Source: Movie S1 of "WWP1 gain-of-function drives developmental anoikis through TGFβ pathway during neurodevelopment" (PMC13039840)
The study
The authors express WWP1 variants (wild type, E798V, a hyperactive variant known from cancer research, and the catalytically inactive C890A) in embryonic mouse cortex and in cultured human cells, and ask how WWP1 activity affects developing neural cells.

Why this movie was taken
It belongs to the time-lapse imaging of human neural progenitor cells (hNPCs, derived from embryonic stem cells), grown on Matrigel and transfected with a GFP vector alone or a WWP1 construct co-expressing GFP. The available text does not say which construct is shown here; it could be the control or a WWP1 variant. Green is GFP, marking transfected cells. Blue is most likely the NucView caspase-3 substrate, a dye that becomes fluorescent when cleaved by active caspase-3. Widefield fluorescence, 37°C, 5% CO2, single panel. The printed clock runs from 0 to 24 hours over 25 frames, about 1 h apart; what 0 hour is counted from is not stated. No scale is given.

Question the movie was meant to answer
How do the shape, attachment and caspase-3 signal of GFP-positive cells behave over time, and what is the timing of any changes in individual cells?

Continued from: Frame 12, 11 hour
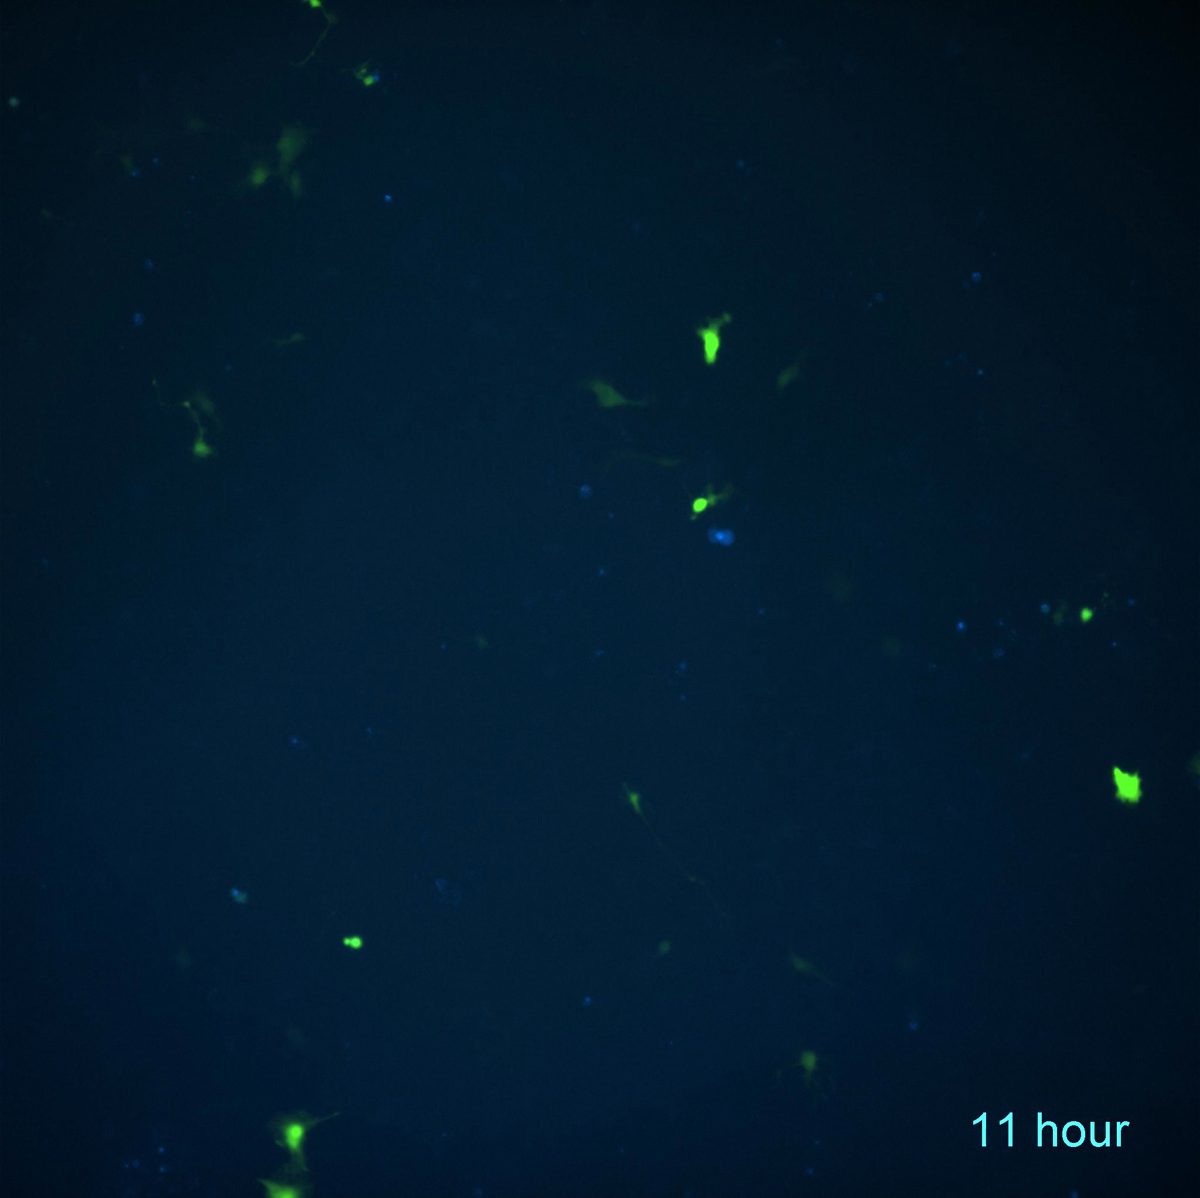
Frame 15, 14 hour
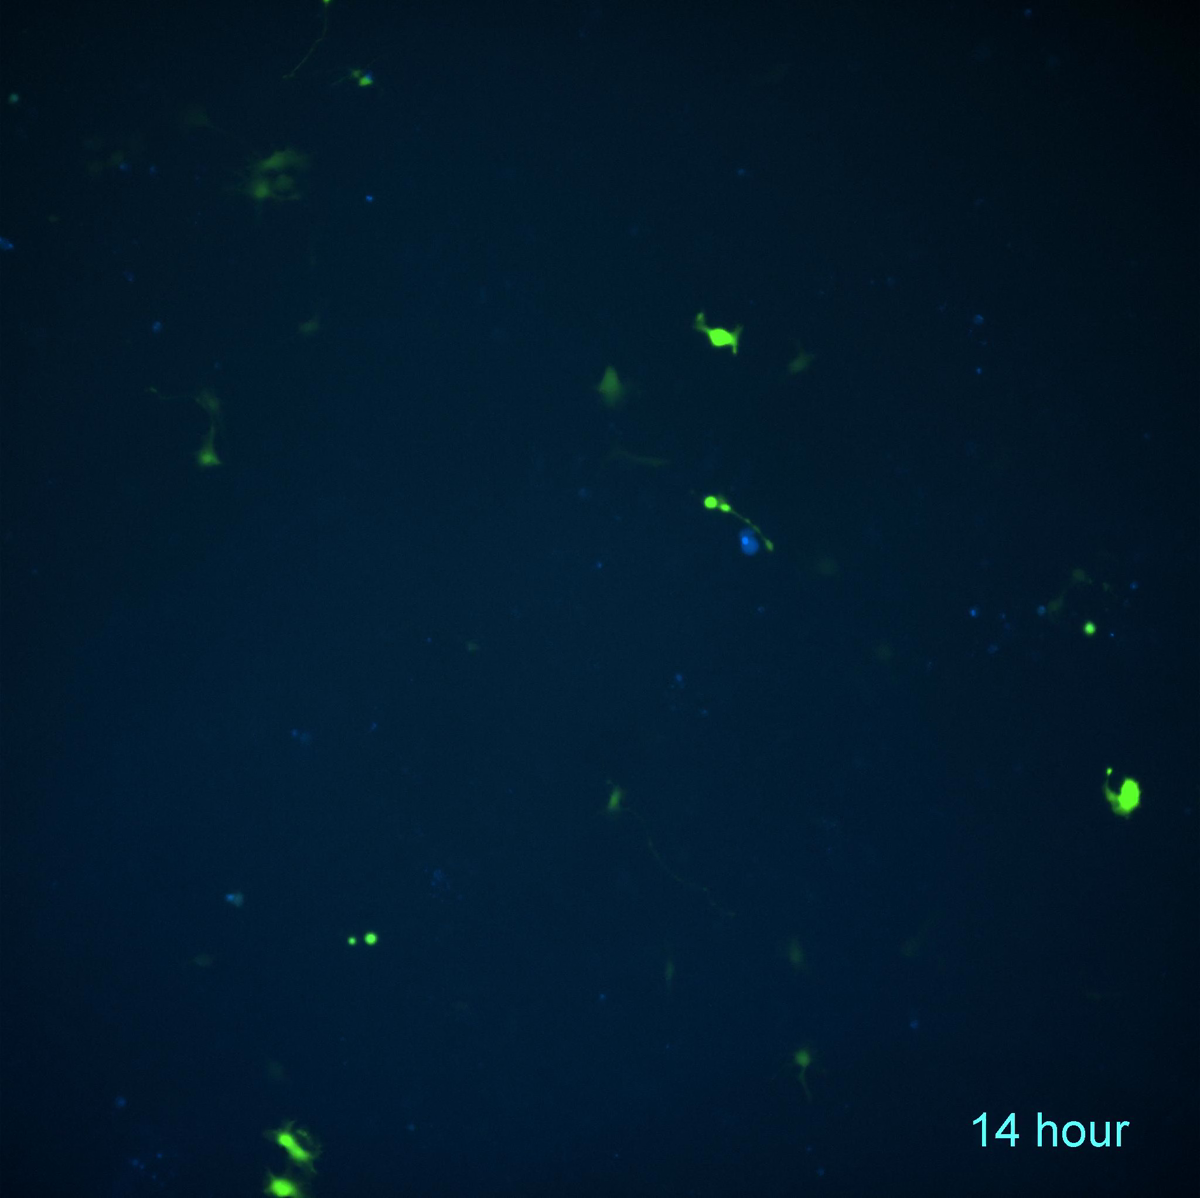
The GFP-positive progenitors are splitting into cells that recover their grip and cells that stay collapsed, and none abruptly gains caspase-3 signal. The formerly multipolar cell turns its single process, then grows a second on the opposite side and is bipolar by 13 to 14 hours, so its contraction was reversible.

The two-armed cell does both: its body tightens into a ball while a thin process lengthens hourly and becomes beaded, reaching past the dye-positive body. This may be a process still anchored at its tip, but beading could also mark cytoskeletal breakdown.

The first rounded cell parts from its bead by 12 hours. Both pieces keep bright GFP, so the bead was probably a bleb that pinched off and resealed. In this cell and the second rounded one the dye channel has risen slowly since rounding, to several times its level in spread cells that are just as GFP-bright. That could be weak caspase-3 activity or autofluorescence of a stressed cell; GFP spilling into the dye channel explains it less well.

The large angular cell compacts again, leaving one curved arm, so any regained grip is limited. The lower-central cell keeps its long process, which bends but stays continuous with the body, so this cell is still well anchored.

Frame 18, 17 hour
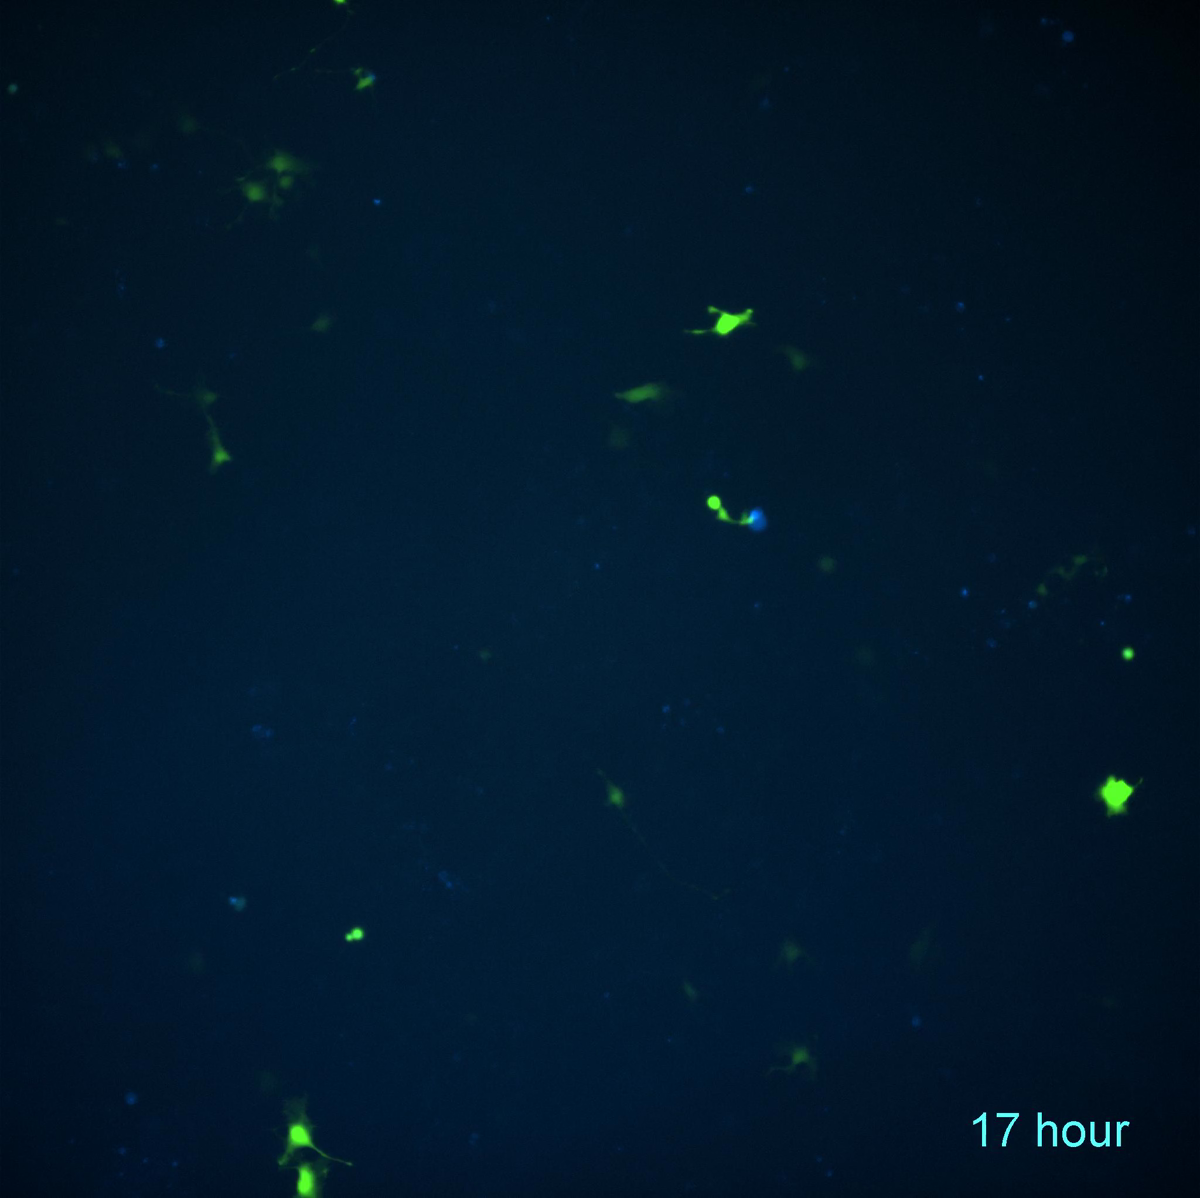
Most transfected progenitors are still rebuilding processes, and none tracked here abruptly gains caspase-3 signal. The formerly multipolar cell goes from bipolar to several arms by 17 hours, so its actin and adhesions still work after its earlier collapse. The lower-central cell keeps its long process, and above the second rounded cell a dim transfected cell draws out into a long, curved shape by 15 to 16 hours.

The two-armed cell's beaded process shortens by 15 hours and is withdrawn by 16, while short arms form and reshape beside the persistent ball. This weakens cytoskeletal breakdown as the explanation for the beading. By 17 hours one bent arm reaches the dye-positive body, which now lies closer. Their overlapping signals could mean contact, pulling or early engulfment, but not caspase-3 activation in this cell.

The second rounded cell shifts position, suggesting weak attachment, yet stays GFP-bright nine hours after rounding, with only weak dye-channel signal. The first rounded cell and its bead touch again, so the bead may still be tethered rather than pinched off. This cell too carries weak dye-channel signal but has not lost GFP, so its membrane still holds.

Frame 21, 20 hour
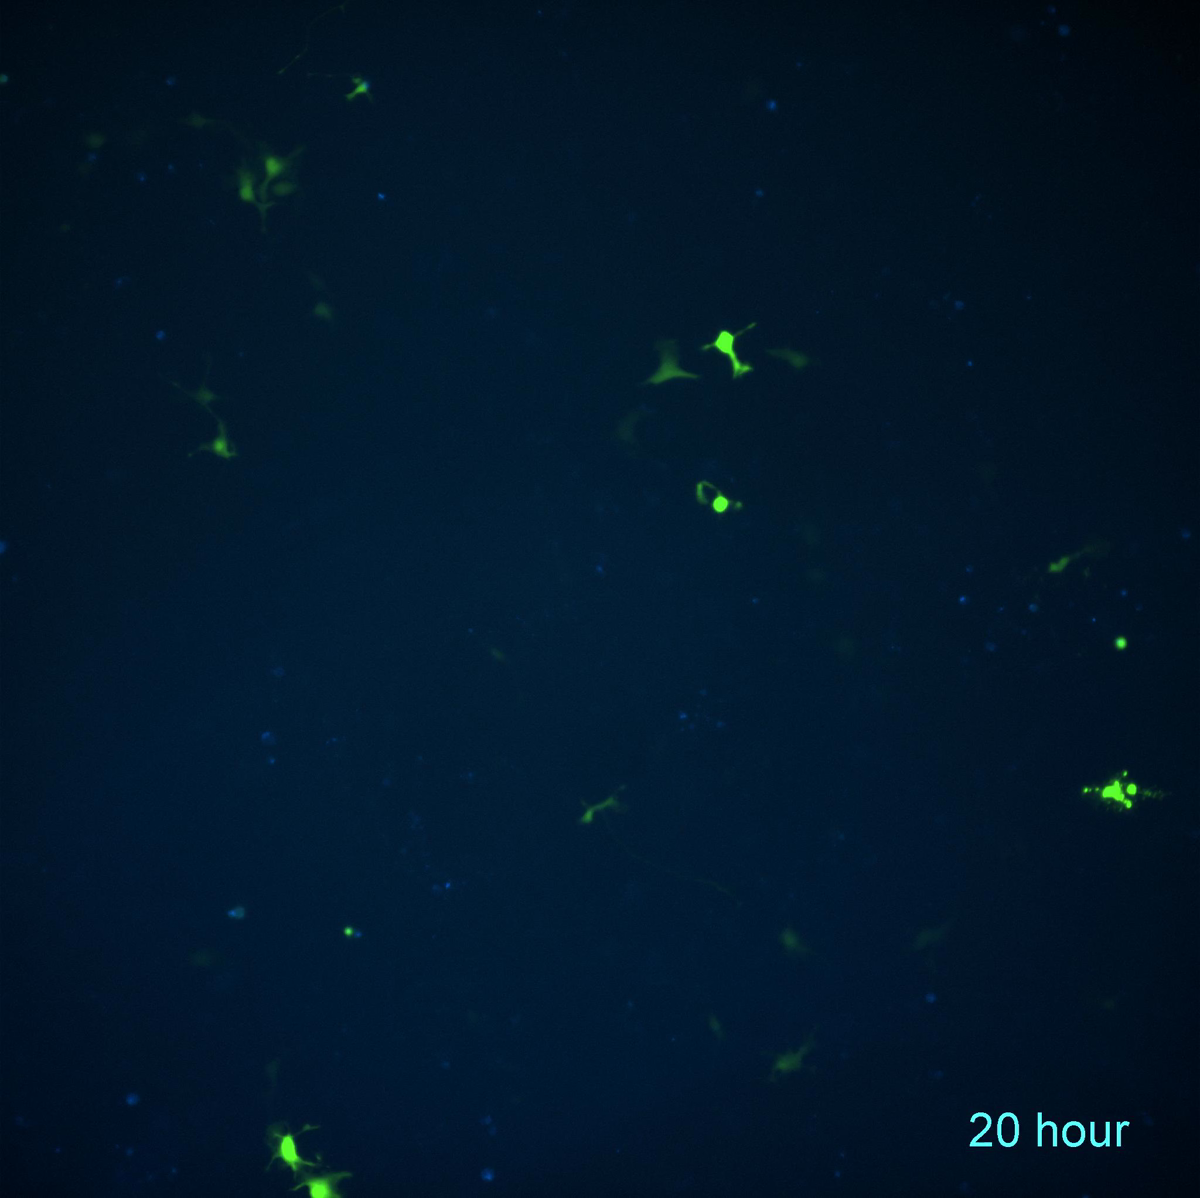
Two transfected progenitors now appear to be dying, by different visible routes. The first rounded cell loses most of its GFP between 17 and 18 hours, and by 18 hours a distinct dye spot fills the place of its main body and persists. Membrane leakage and a strong caspase-3 signal therefore fall within the same hour, about 15 hours after it became a ball. Some of the dye may have been there before, hidden under the GFP. The bead beside it keeps its GFP, so it no longer shares cytoplasm with the body even though it stays stuck to it; my reading that the bead was merely tethered now looks weaker.

The large angular cell becomes lobed and spiky, then by 20 hours breaks into bright beads around a shrunken core. This resembles apoptotic fragmentation, but without a strong dye signal, although its intense GFP could hide a weak one.

The dye-positive body has left the two-armed cell by 18 hours, and a similar one appears beside the angular cell only at 19 hours. It is probably loose, so the earlier contact was not completed engulfment.

Other cells still rebuild: the formerly multipolar cell compacts by 19 hours, then re-extends arms, while the two-armed cell grows a looped process from its ball.

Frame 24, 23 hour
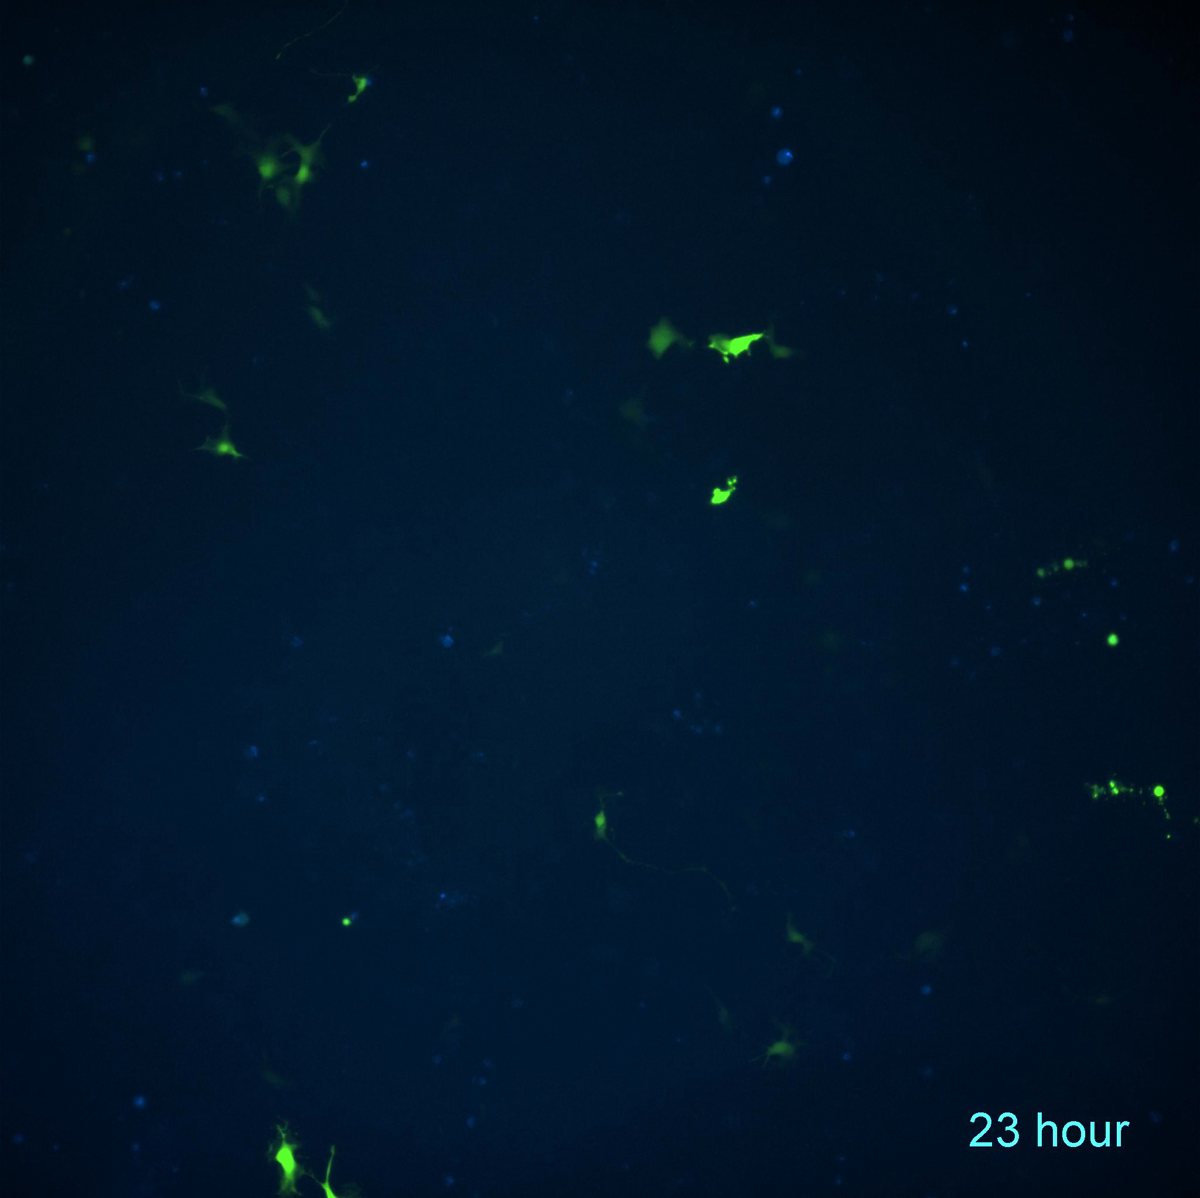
Two transfected progenitors are now breaking up without a strong dye signal. The large angular cell's fragmentation runs on: its core separates into large spheres and small beads by 22 hours. One large sphere carries weak dye-channel signal at 21 to 22 hours while another of equal GFP does not, so the signal may mark the fragment holding DNA. By 23 hours that sphere is gone, and one large sphere remains with bead trails, perhaps membrane still stuck to old adhesions. A dimmer process-bearing cell above the second rounded cell stays elongated until 21 hours, turns lumpy by 22 and is a row of beads by 23, so its collapse takes about two hours. Its beads have more dye-channel signal for their GFP than the intact cell had, but far less than the central cell at its peak. Weak caspase-3 activity is possible, as are caspase-independent death, dye lag or little DNA for cleaved NucView to bind.

The second rounded cell remains a bright ball with weak dye-channel signal 15 hours after rounding. The two-armed cell withdraws its loop and becomes compact and irregular with small beads, an uncertain fate. The formerly multipolar cell keeps reshaping, elongating and then broadening, while the lower-central cell retains a clearly continuous long process.

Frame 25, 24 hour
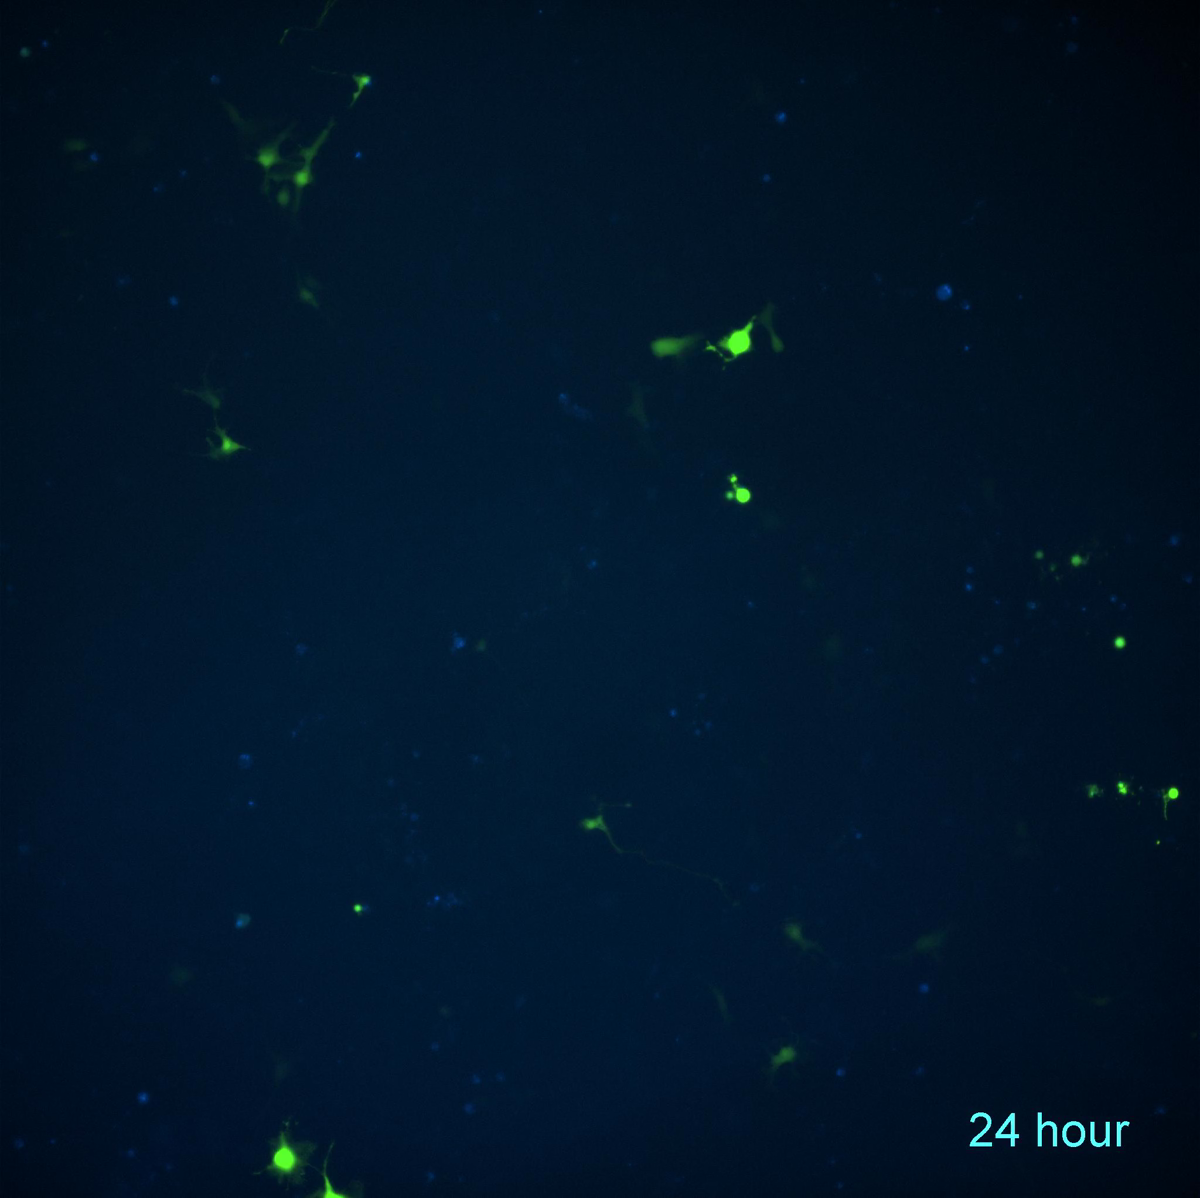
Another transfected progenitor takes on a dying shape without a strong caspase-3 signal. The two-armed cell, irregular an hour ago, rounds into a smooth bright ball with smaller beads attached, suggesting cortical contraction with blebbing after its grip failed. It recovered arms after earlier contractions, so death is likely but not proven.

The formerly multipolar cell also gathers its cytoplasm into a round body, but keeps thin processes on opposite sides. It therefore still seems anchored and could respread, as before. In the two fragmenting cells, larger GFP-filled spheres persist while the finer bead trails thin out, as if membrane remnants were detaching or leaking. The second rounded cell stays GFP-bright with weak dye-channel signal 16 hours after rounding, and the lower-central cell keeps its long process. The first rounded cell's dye spot still lies against its GFP-bright bead, and the upper-edge cell still has processes and its old dye spot.

Over the day, shape loss comes before strong dye signal in the two cells where both can be timed, by about 2 hours in the central cell and about 15 in the first rounded cell, while others collapse without it. Rounding is thus a poor clock for caspase-3 activation here, and without knowing the construct, none of this can be attributed to WWP1.

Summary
Progenitors stay spread while integrin grip on Matrigel balances actomyosin pull. Throughout the 24 hours, transfected cells remodel within an hour or so, and shape loss is sometimes reversible: the multipolar cell draws in its arms by 1 hour, is a thick body at 8, regrows arms by 17 and rounds again at 24 with its processes retained. Others do not recover. A small central cell rounds by 7 hours, gains strong dye signal by 9 and then loses its GFP, the clearest case of caspase-3 activation. The first rounded cell is a ball by 3 hours, then between 17 and 18 loses most of its GFP as a dye spot appears in its body, leaving a bright bead beside it. A second rounds by 7 to 8 hours and stays GFP-bright to 24, with only a weak, slowly rising dye-channel signal. The large spindle cell contracts at 7 to 8 hours, briefly regains angular protrusions, and fragments from 20. A dimmer neighbour beads at 22 to 23, and the two-armed cell becomes a blebbed ball at 24. Several cells remain attached throughout.

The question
The movie answers this partly. It times shape and attachment well: rounding takes one to a few hours, is reversible in some cells and leads to fragmentation or lasting rounding in others. Strong caspase-3 signal can be timed in two cells, and in both it follows shape loss: by about 2 hours in the central cell and about 15 in the first rounded cell. In both, GFP is lost within an hour or two of the dye, as expected if the membrane then leaks. The central cell was tracked in place, so a drifting body is an unlikely explanation there. Most other collapsed cells show no strong dye, which does not prove caspase-3 stayed off. In neuronal cell lines, retraction and blebbing can be caspase-independent and reversible (PMC10329692), which fits the weak link seen here. The dye's identity is inferred. With the construct unknown, and unknown also in the companion movie, nothing here can be attributed to WWP1.

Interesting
First, the upper-edge cell keeps processes and a dye spot side by side for all 24 hours, so dye in a GFP-positive cell is not always a death signal. It may have engulfed a dying fragment, or a dead neighbour may be stuck to it. I am confident of the persistence but not the cause; a nuclear label and a lysosome marker would distinguish these.

Second, both lasting GFP-bright balls gain weak dye-channel signal over hours, several-fold above equally bright spread cells; one leaks at 18 hours and the other has not by 24. This could be slow caspase-3 activity in a sealed cell, or autofluorescence of a dying one. Confidence in the rise is moderate to high, in its cause low. Caspase inhibition, an unstained control, annexin V and a membrane-impermeant dye would test this, with staurosporine as a positive control for the dye.

Third, the lower-central cell carries one long process throughout. Its body moves away while the far end stays roughly in place, so the body may be drawing out an anchored trailing process. Confidence is moderate; labelling adhesions and cutting the tip with a laser would test it.

